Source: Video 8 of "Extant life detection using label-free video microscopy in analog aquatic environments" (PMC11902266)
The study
The authors use a digital holographic microscope to film untreated or simply stimulated water, brine and ice-melt samples from extreme field sites, and test whether active motion, shape and optical properties can serve as signs of life.

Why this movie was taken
It is one of a set of recordings of the same kind of sample at 22, 25, 30 and 42 ºC; this one is at 30 ºC. The sample is water from a hot saline spring at the Salton Sea, California (pool at 39 ºC, pH 6.9, 3.4% NaCl), holding a natural, unidentified mixture of small and large microbes. There is no stain or label: grey contrast comes from absorption and scattering of 405 nm laser light (probably an amplitude reconstruction; whether one focal plane or a projection is not stated). Single panel. Scale bar 25 µm. The number at top left has no unit and is probably a frame index. Acquisition was at most 15 frames per second; the real interval in this file is not stated.

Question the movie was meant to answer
At 30 ºC, do any particles move in a way that drift, sinking or Brownian motion would not explain, and if so, which and how?

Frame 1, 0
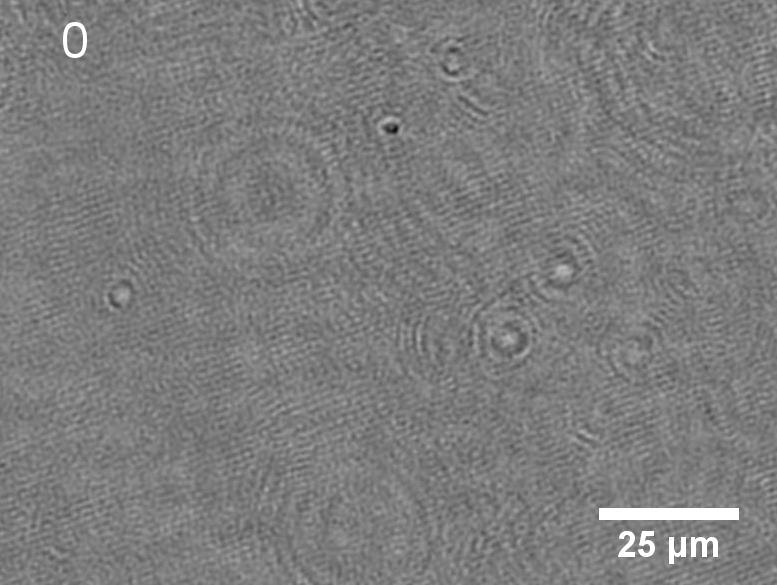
The system is a mixed, unidentified microbial community in hot-spring water about as salty as the sea, here held at 30 ºC, nine degrees below its pool. Its members probably include bacteria, perhaps archaea and small eukaryotes, suspended among mineral grains and debris. In other aquatic microbes, swimmers drive rotary flagella with ion gradients (protons, or often sodium in salty water), while eukaryotes beat flagella or cilia with ATP-powered dynein. Warming generally speeds these motors and thins the water until heat begins to damage the cell, so the temperature series asks how much of the community is active at each step. At a micrometre or two, inertia is negligible: a cell that stops pushing stops almost at once, so sustained, directed travel independent of its neighbours would point to metabolism.

At this moment the community appears sparse. One compact, strongly absorbing or scattering particle, roughly 2–3 µm across, lies near focus, and a few fainter ones are scattered around it; those wrapped in rings are probably at other depths, so their ring width is not body size. No flagella or internal structures are resolved. Any of these could be a cell or a grain, and a single frame cannot show which, if any, is swimming.

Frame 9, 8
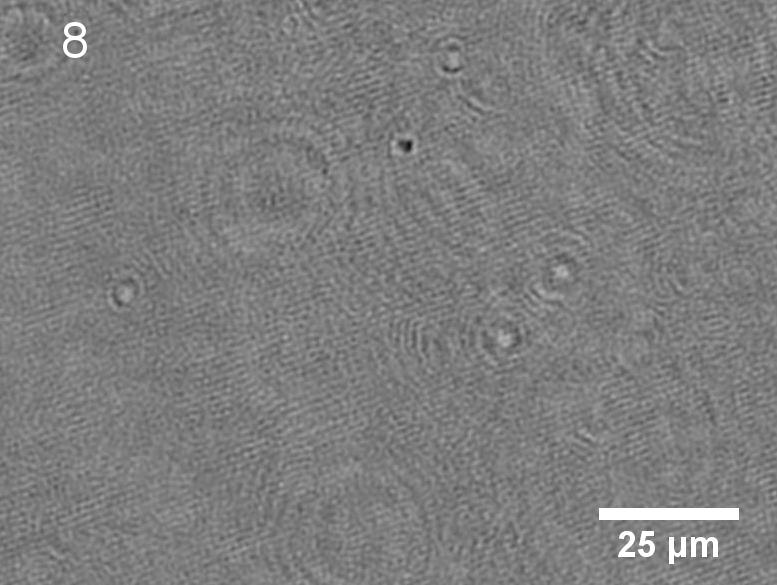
One particle now separates itself from the rest: the compact one near focus travels about 4 µm in a nearly constant direction, through small steps of similar size. The particles around it shift by about a micrometre or less, which argues against a current carrying the whole field. Brownian steps should keep reversing, so this persistence fits slow propulsion, probably by flagella too thin to resolve. One count repeats the previous image; if distinct images came at no more than 15 per second, its average speed is at most about 9 µm/s, slow for many swimming bacteria.

Its outline and the side of its bright rim change as it goes, which could be a slightly elongated cell rolling or wobbling, or a small focus change. The evidence is not yet decisive: a dense grain could sink along this path if gravity lies partly in the plane, or flow could differ with depth. A turn or change of pace would strengthen the case for life.

The neighbours show no clear swimming; a faint ringed object comes into view at the field's edge, probably at another depth.

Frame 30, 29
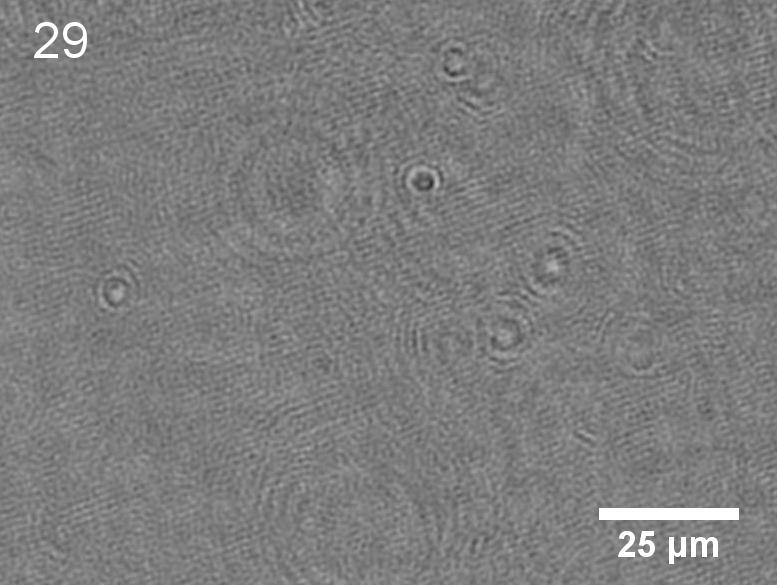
The compact particle remains the only strong candidate for a swimmer. It advances another 7 µm or so along one diagonal, but unevenly: it almost stalls around counts 12 to 15, then covers most of the distance afterward. Its average pace falls from about 0.5 to 0.35 µm per count, at most about 8 µm/s if distinct images came at 15 per second. From about count 22 its core fades inside a widening, more even ring, so it is also leaving the focal plane, and its in-plane speed understates its true speed.

A motor that slows or reorients could produce this pattern, but Brownian jostling over a few frames could also make so brief a stall. Sinking is still possible: in another study, mineral grains 1–2 µm across sank at about 2.4 µm/s and non-motile bacteria at only about 0.2 µm/s [PMC8401815].

The neighbours shift up to about 2 µm in differing directions, and one changes its ring pattern, probably by moving in depth. Brownian motion can explain this.

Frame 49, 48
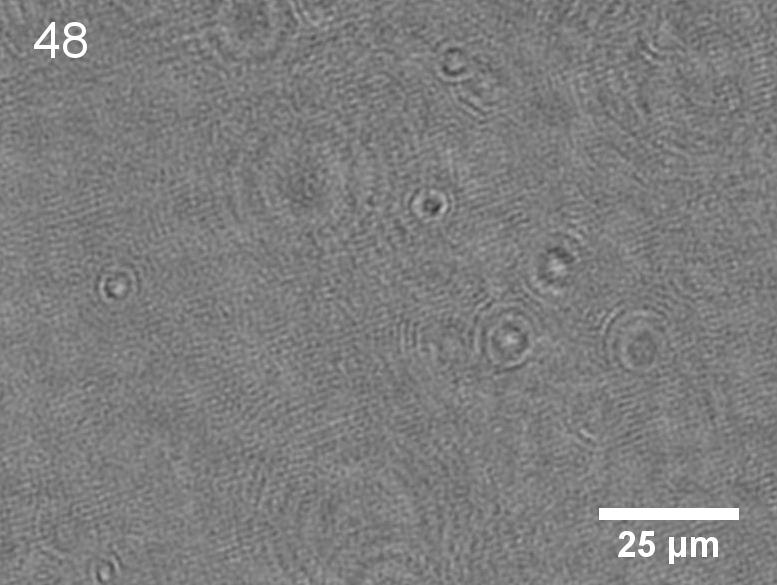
The compact particle now gives the best evidence so far that it is a living swimmer: it advances about 5.5 µm between counts 29 and 42, then backs up by more than 1 µm, with some sideways shift, by count 48. Its pace on the outward leg is about 0.43 µm per count, at most about 9 µm/s, while nearby particles shift only about 1–2 µm. Steady sinking would not reverse, and a shared current should carry the neighbours too.

Many flagellated bacteria back up or reorient when their motors switch rotation, which could be happening here. The return is short, though, so Brownian jostling during a pause remains possible. The bright ring around its dark core is at its widest from about count 41 to 48. Ring size generally grows with distance from focus [PMC11051601], so the candidate has probably moved further out of the focal plane and is travelling in three dimensions.

A small object enters at the field's edge by count 45 and moves inward about 2 µm in three counts. It may be a second swimmer, but its track is too short to judge.

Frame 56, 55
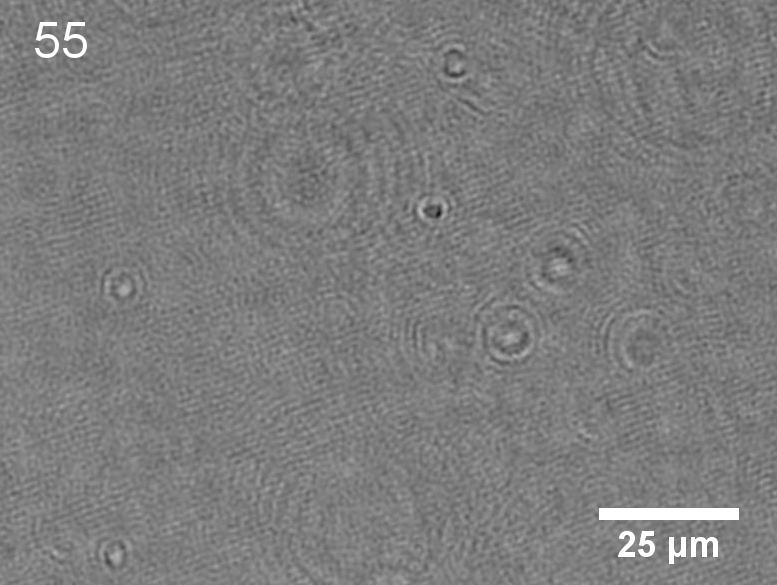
The compact cell candidate has all but stopped in the image plane: between counts 48 and 55 it jitters within about 1 µm, no more than its neighbours. The short backward step in my last note therefore did not grow into a reversed run, which weakens the motor-switching idea. A stop after long travel still argues against steady sinking in open water, unless the particle has reached a surface. A living swimmer might be pausing, be tethered, or be moving mainly in depth; its ring narrows slightly, which favours some movement back toward focus.

Two other objects are now the more convincing movers. The small entrant goes about 4 µm further inward, making more than 5 µm since count 45 in a fairly steady direction. A strongly defocused object, which came in at another edge by about count 47, travels roughly 10 µm in these seven counts. Other neighbours shift about 1 µm or less, so both are probably swimmers, though flow at their depths remains possible. Counts 49–50 and 53–54 repeat the same image, so pace per count is only approximate.

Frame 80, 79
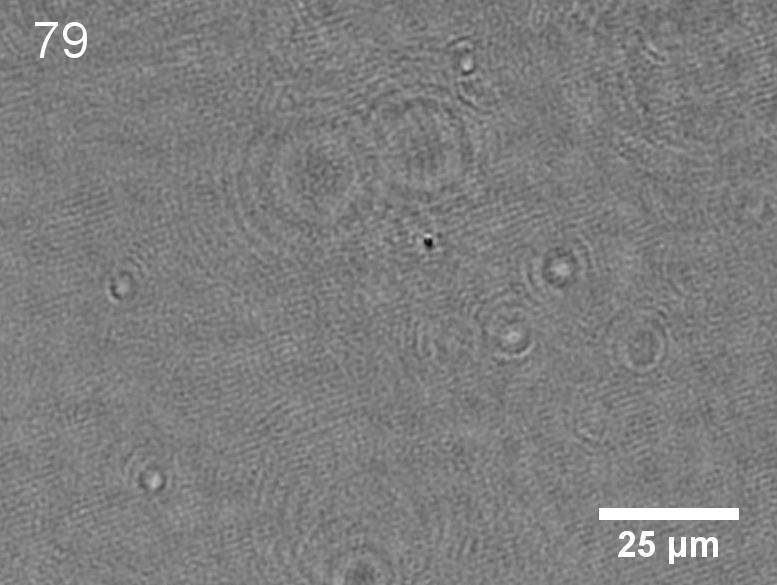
The community now shows three particles moving independently, which makes active swimming the best explanation. The compact cell candidate stays put until about count 59, then resumes travel and covers 5–6 µm, at about 0.3 µm per count. This weakens my earlier suggestion that it had reached a surface or become tethered. Stopping and restarting fits a motor that idles and re-engages, though the cause is not visible. Its bright ring closes in steadily and its core shrinks to a dark point, so it is probably swimming back toward the focal plane as it goes.

The small entrant travels about 15 µm along a steady path roughly opposite to the compact particle's, so sinking cannot explain both. The strongly defocused object passes a large ringed neighbour, crossing about 30 µm at roughly 1.25 µm per count (at most about 27 µm/s). It is probably a swimmer at another depth.

That neighbour has a similar dark centre and nearly as wide a ring, so it probably lies at a comparable depth, yet it drifts only about 2 µm. Flow at that depth therefore cannot easily carry the fast object. Other particles shift only about 1–2 µm.

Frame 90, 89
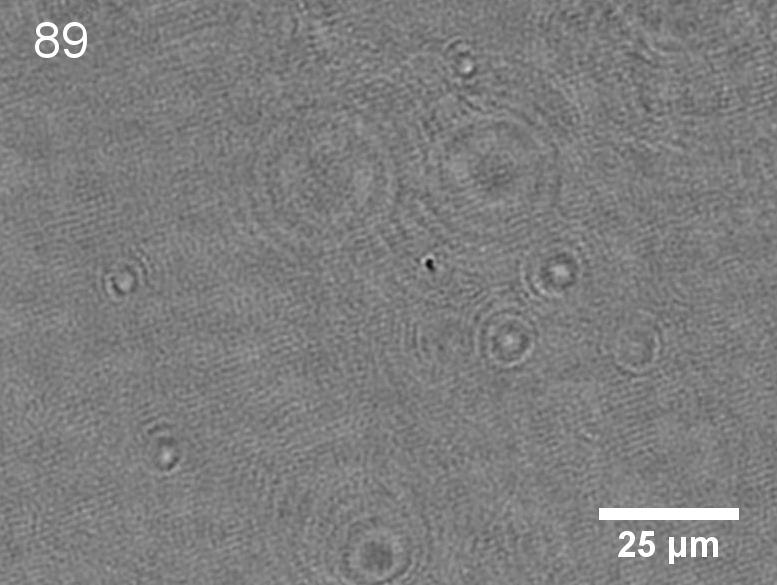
The community keeps three separate tracks going, and persistence over many counts strengthens the case for self-propulsion. The compact cell candidate travels about 4 µm with no reversal, slowly until about count 84 and somewhat faster afterward. Its dark core looks longer around counts 84–86 and compact again by 89, which could be a slightly rod-shaped cell tilting as it swims, although a depth change would look similar. Its bright ring is now at its smallest, so it is close to focus.

The small entrant advances about 5 µm, still nearly opposite to the compact candidate. The defocused object draws away from its slowly drifting ringed neighbour by about 13 µm, at most about 28 µm/s, a pace common among flagellated bacteria, though its true size and kind remain unknown.

A fourth, ringed object moves about 5 µm inward from the field's edge, roughly parallel to the small entrant. It may be another swimmer, but their shared heading keeps a local flow possible for that pair. Most other particles shift about 1 µm or less.

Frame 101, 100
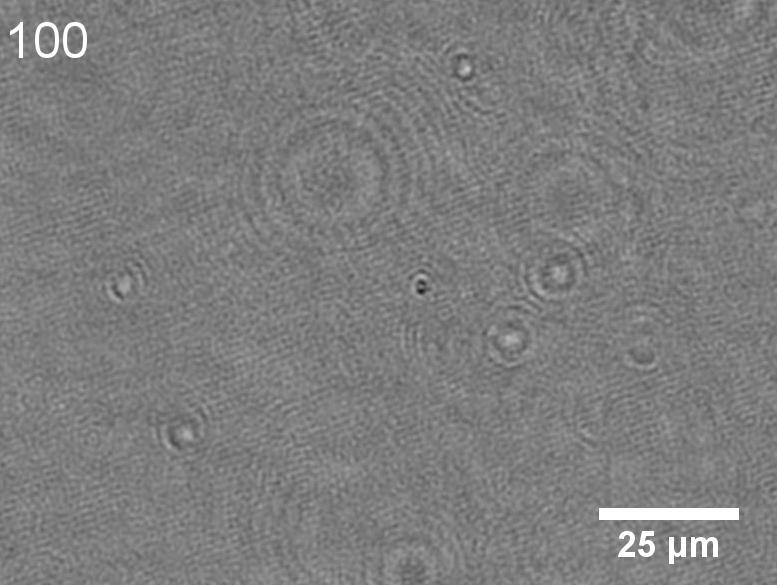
The community's movers now change heading independently, which fits separately powered cells better than shared flow. The fourth, ringed object veers along and then back toward the field's edge, covering about 7 µm, mostly after count 94. Its path no longer parallels the small entrant's, which weakens my earlier concern that local flow carries that pair. The entrant itself bends: about 2.5 µm along one heading until count 93, then about 3.5 µm at a clear angle. This could be active reorientation, although Brownian rotation also bends a small swimmer's path.

The compact cell candidate keeps an almost steady pace for 4–5 µm. Its dark core thins briefly at 93–94, darkens again, then loses contrast from about count 96 and looks double by 100. A cell crossing the focal plane, where its contrast is weakest, would do this, and roll may add to it; the doubling is no evidence of division.

The defocused object travels another 13 µm, at most about 24 µm/s, while most neighbours shift only about 1 µm.

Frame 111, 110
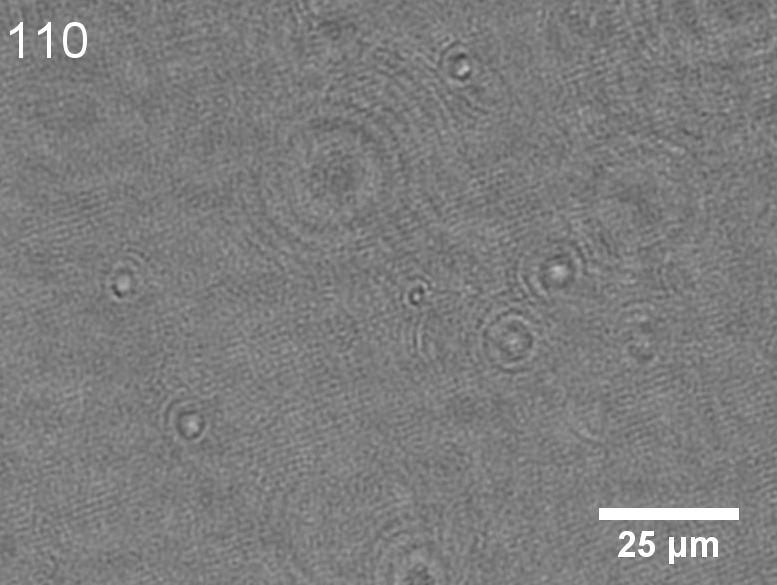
The movers now differ clearly in pace, as expected of separately powered cells. The compact cell candidate slows to about a third of its last pace, advancing only about 1.5 µm (at most about 3 µm/s). That hardly exceeds its neighbours' shifts of about 1 µm or less, so this stretch alone is no evidence of in-plane swimming. Its appearance is more telling. The core that was dark until about count 97 becomes bright inside a dark ring by 104 and stays so to 110, while an outer ring widens. That lasting inversion fits a cell that has crossed the focal plane and is moving away on its other side, so a path tilted in depth may explain the apparent slowing. Quicker changes around counts 100 to 103 ride on top of this and could be body roll or wobble; in other bacteria, the body counter-rotates against its flagella, faster than this sampling could follow.

The small entrant covers about 2 µm, and the fourth, ringed object about 1 µm; both are close to Brownian range. The defocused object remains the fastest, travelling about 13 µm (at most about 28 µm/s) on a nearly straight path, though its faint centre makes this approximate.

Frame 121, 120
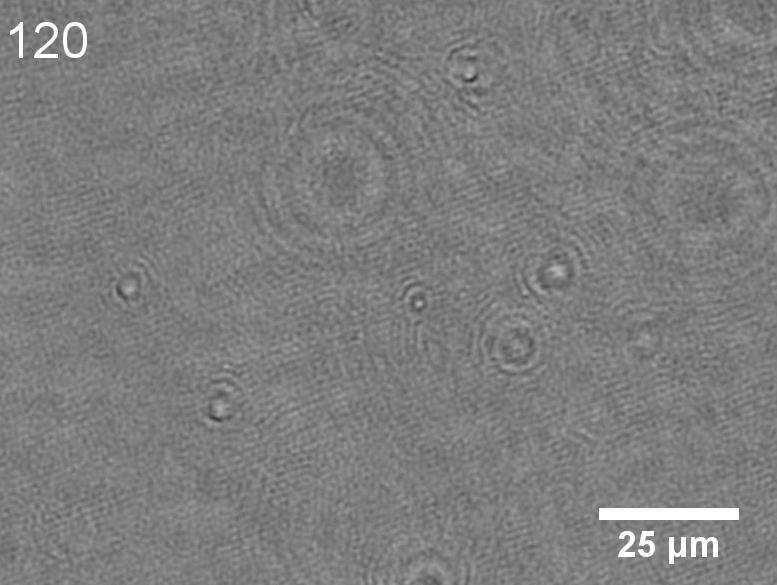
The small entrant swims off again after a near-pause, while the compact cell candidate stalls, so two particles tens of micrometres apart have swapped activity levels. The entrant covers about 6 µm (at most about 12 µm/s), faster after count 115, and its path bends from diagonal to nearly straight across. A cell whose motor re-engages or reorients could do this; the cause is not visible.

The compact candidate first jitters in place, then shifts about 2 µm between counts 115 and 117, for a net change of just over 1 µm. This is no more than its neighbours, so this stretch alone gives no evidence of in-plane swimming. Its centre stays bright inside a dark ring, and its rings are wider than in the last stretch's first counts, so it remains out of focus and may still be moving in depth.

The defocused object keeps its pace, about 13–15 µm (at most about 32 µm/s). Several other particles, including the fourth, ringed one, shift 1–2 µm. This may be slight drift or jitter, but it is too small to explain the two clear movers.

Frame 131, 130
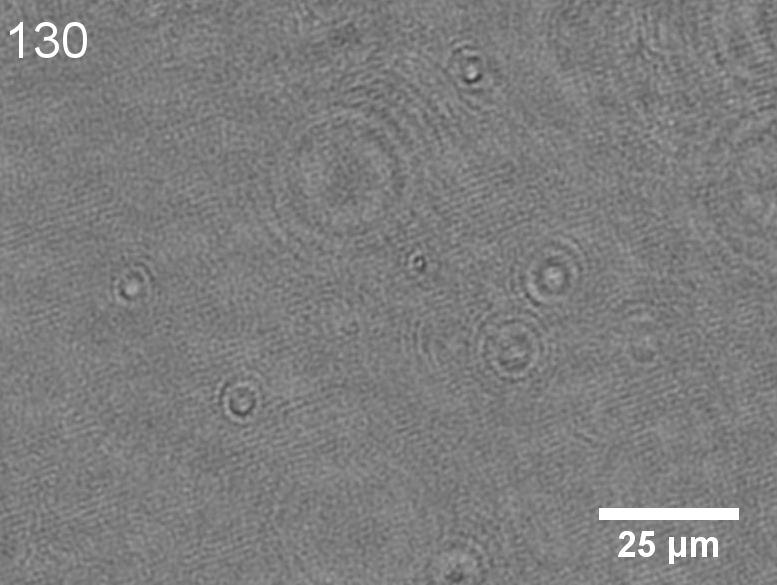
The compact cell candidate resumes travel abruptly, showing that its earlier stall was temporary. After staying put until about count 122, it covers roughly 4 µm by count 125 (at most about 22 µm/s, its fastest stretch so far), then slows over the next 2–3 µm. Its nearest ringed neighbours shift only about 1 µm or less, so neither jitter nor a shared current accounts for this burst. A flagellar motor re-engaging would fit, as would a cell turning from swimming in depth to swimming in the image plane. The second idea gains some support, because its rings shrink as it sets off and it becomes small and faint by count 130, as it should on returning toward focus.

The small entrant does the reverse: it advances about 4 µm, mostly before count 127, then nearly stops. The fourth, ringed object moves about 4 µm on a roughly parallel course, partly cut off by the field's edge, renewing its case as a swimmer, though weak local flow could contribute. The fast defocused object reaches the field's edge, where its centre is no longer reliable to follow.

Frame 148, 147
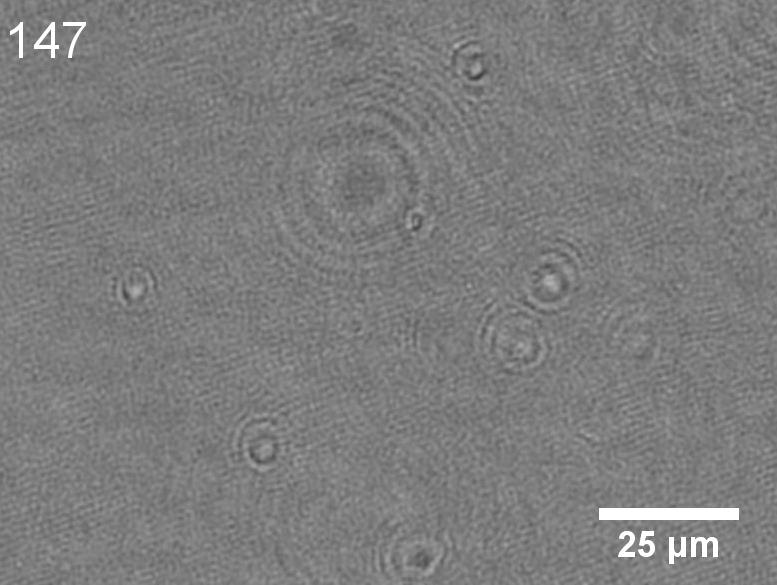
The community now has two clear swimmers and a probable third active at once, in different directions, so one current or uniform sinking could hardly carry all three. The small entrant ends its near-pause and covers about 9 µm at an almost even pace (at most about 12 µm/s). The compact cell candidate travels about 7 µm roughly the opposite way, at a fairly even 0.4 µm per count (at most about 10 µm/s). The fourth, ringed object at the field's edge moves about 7 µm, mostly after count 136, no longer parallel to the entrant; this weakens the shared-flow explanation I kept open for that pair.

Several ringed neighbours, some lying between the movers, shift only about 1–2 µm and serve as a control for Brownian jostling. Independent motors that idle and re-engage would explain the staggered starts, though the cause is not visible. The compact candidate alternates between two dark points, lying along its path, and a small ring with a brighter middle. This is probably tilt or a small shift near focus, not division. The fast defocused object can no longer be followed.

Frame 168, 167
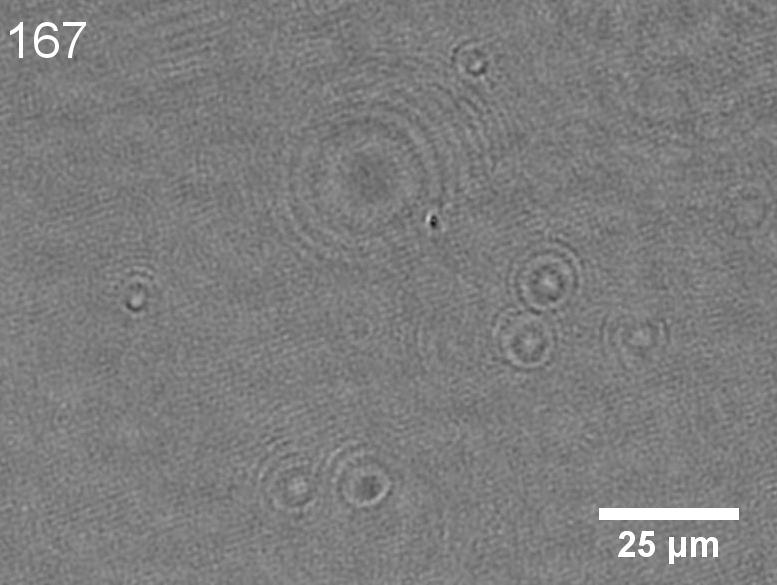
The community now gives one of its strongest signs of independent propulsion: two swimmers approach each other from nearly opposite directions. The small entrant keeps a fairly even pace over about 9 µm (at most about 10 µm/s). The fourth mover, the ringed object from the field's edge, travels about 16 µm, much farther than in any earlier stretch, which makes it a convincing swimmer. Neither sinking nor a simple current would drive them toward each other while several neighbours shift only about 1–2 µm.

The ringed swimmer slows from roughly 0.9 to 0.5 µm per count and bends sideways, most clearly after count 160. Reduced motor output, reorientation or a tilt into depth could explain this. The pair end about 12 µm apart in the image plane, but the entrant has a bright centre and the fourth mover a dark one. That suggests they lie on opposite sides of the focal plane, at different depths, so the approach is no evidence of attraction or contact.

The compact cell candidate mostly hovers until about count 157, then advances about 3 µm, again stop-and-go. Its core is now dark and compact again, as it was when it last came near focus.

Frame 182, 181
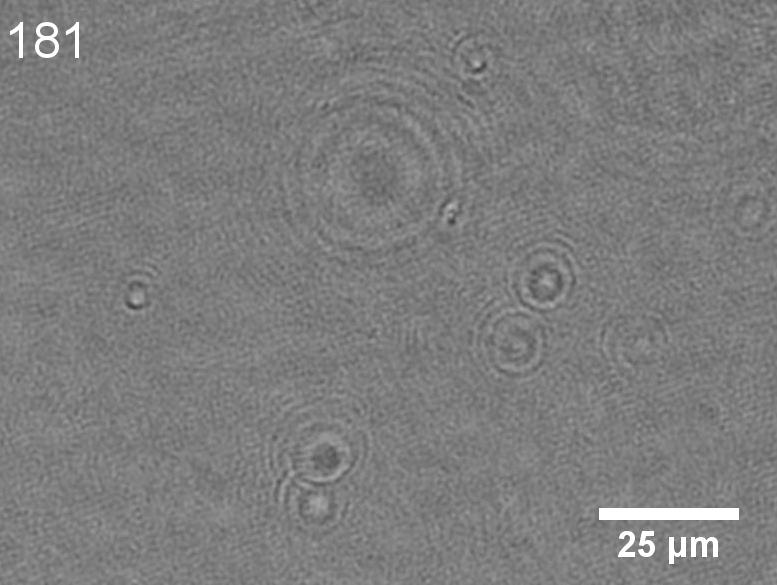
The two approaching swimmers pass without stopping, and each veers to its own side of the other. The fourth mover covers about 9 µm (at most about 13 µm/s), first nearly straight across, at a quicker pace than it had just reached, and then turning aside from about count 174. The small entrant goes about 5 µm (at most about 7 µm/s), straight across and then diagonally the opposite way. Their centres come within about 6–7 µm in the image plane around counts 174–179, then separate. Their rings overlap, but the entrant keeps its bright centre and the fourth mover its dark one, so the two can be told apart throughout. The same contrast puts them probably on opposite sides of the focal plane. Each cell's flow could deflect the other only if they were close in depth too, so the turns are quite possibly coincidental.

The compact cell candidate creeps until about count 176, then covers roughly 2 µm of its 3–4 µm total. From count 177 its dark core breaks into a double form with a brighter middle, as it did at about count 100, so it has probably crossed the focal plane again.

One ringed neighbour shifts about 2 µm, still explicable as Brownian motion; others barely move.

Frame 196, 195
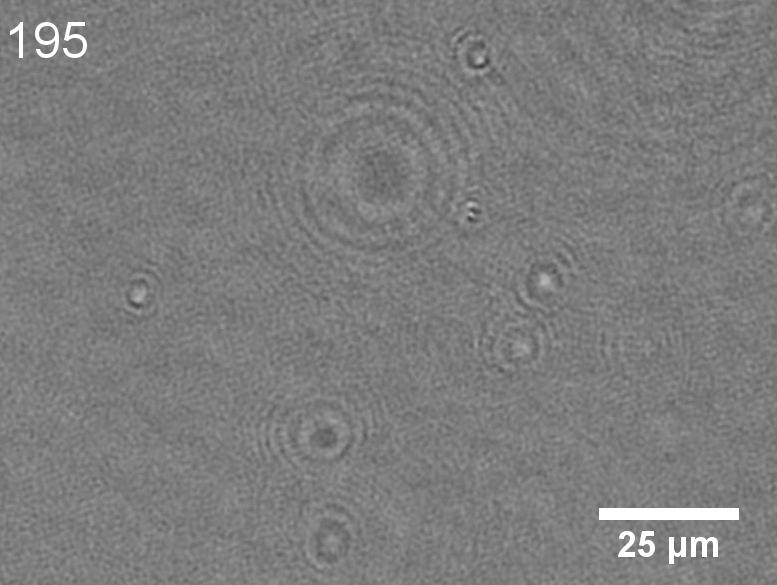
The two swimmers that passed each other now part, each still propelling itself, so their encounter led to neither attachment nor a shared course. The small entrant, still bright-centred, covers about 7 µm (at most about 12 µm/s), while the dark-centred fourth mover goes about 4 µm in nearly the opposite direction. Their spacing more than doubles, from about 8 to 18 µm in the image plane. A small cell's own flow field fades within a few body lengths, so mutual pushing alone is unlikely to sustain this. Each probably turned and kept driving, but what caused the turns remains unknown.

The compact cell candidate travels about 4 µm along a nearly straight path at an even pace (at most about 6 µm/s), without its usual stalls. Its core stays double or barred, with a brighter middle, throughout. The two parts lie across the path now but lay along it at counts 130–147, when the cell headed another way; their direction has barely changed although the heading turned by about 90°. The pair is therefore unlikely to be the long axis of a swimming rod, and shows no division.

Most neighbours shift about 1 µm or less. One develops a brighter centre with almost no sideways motion, probably through a small change in depth or tilt, which needs no propulsion.

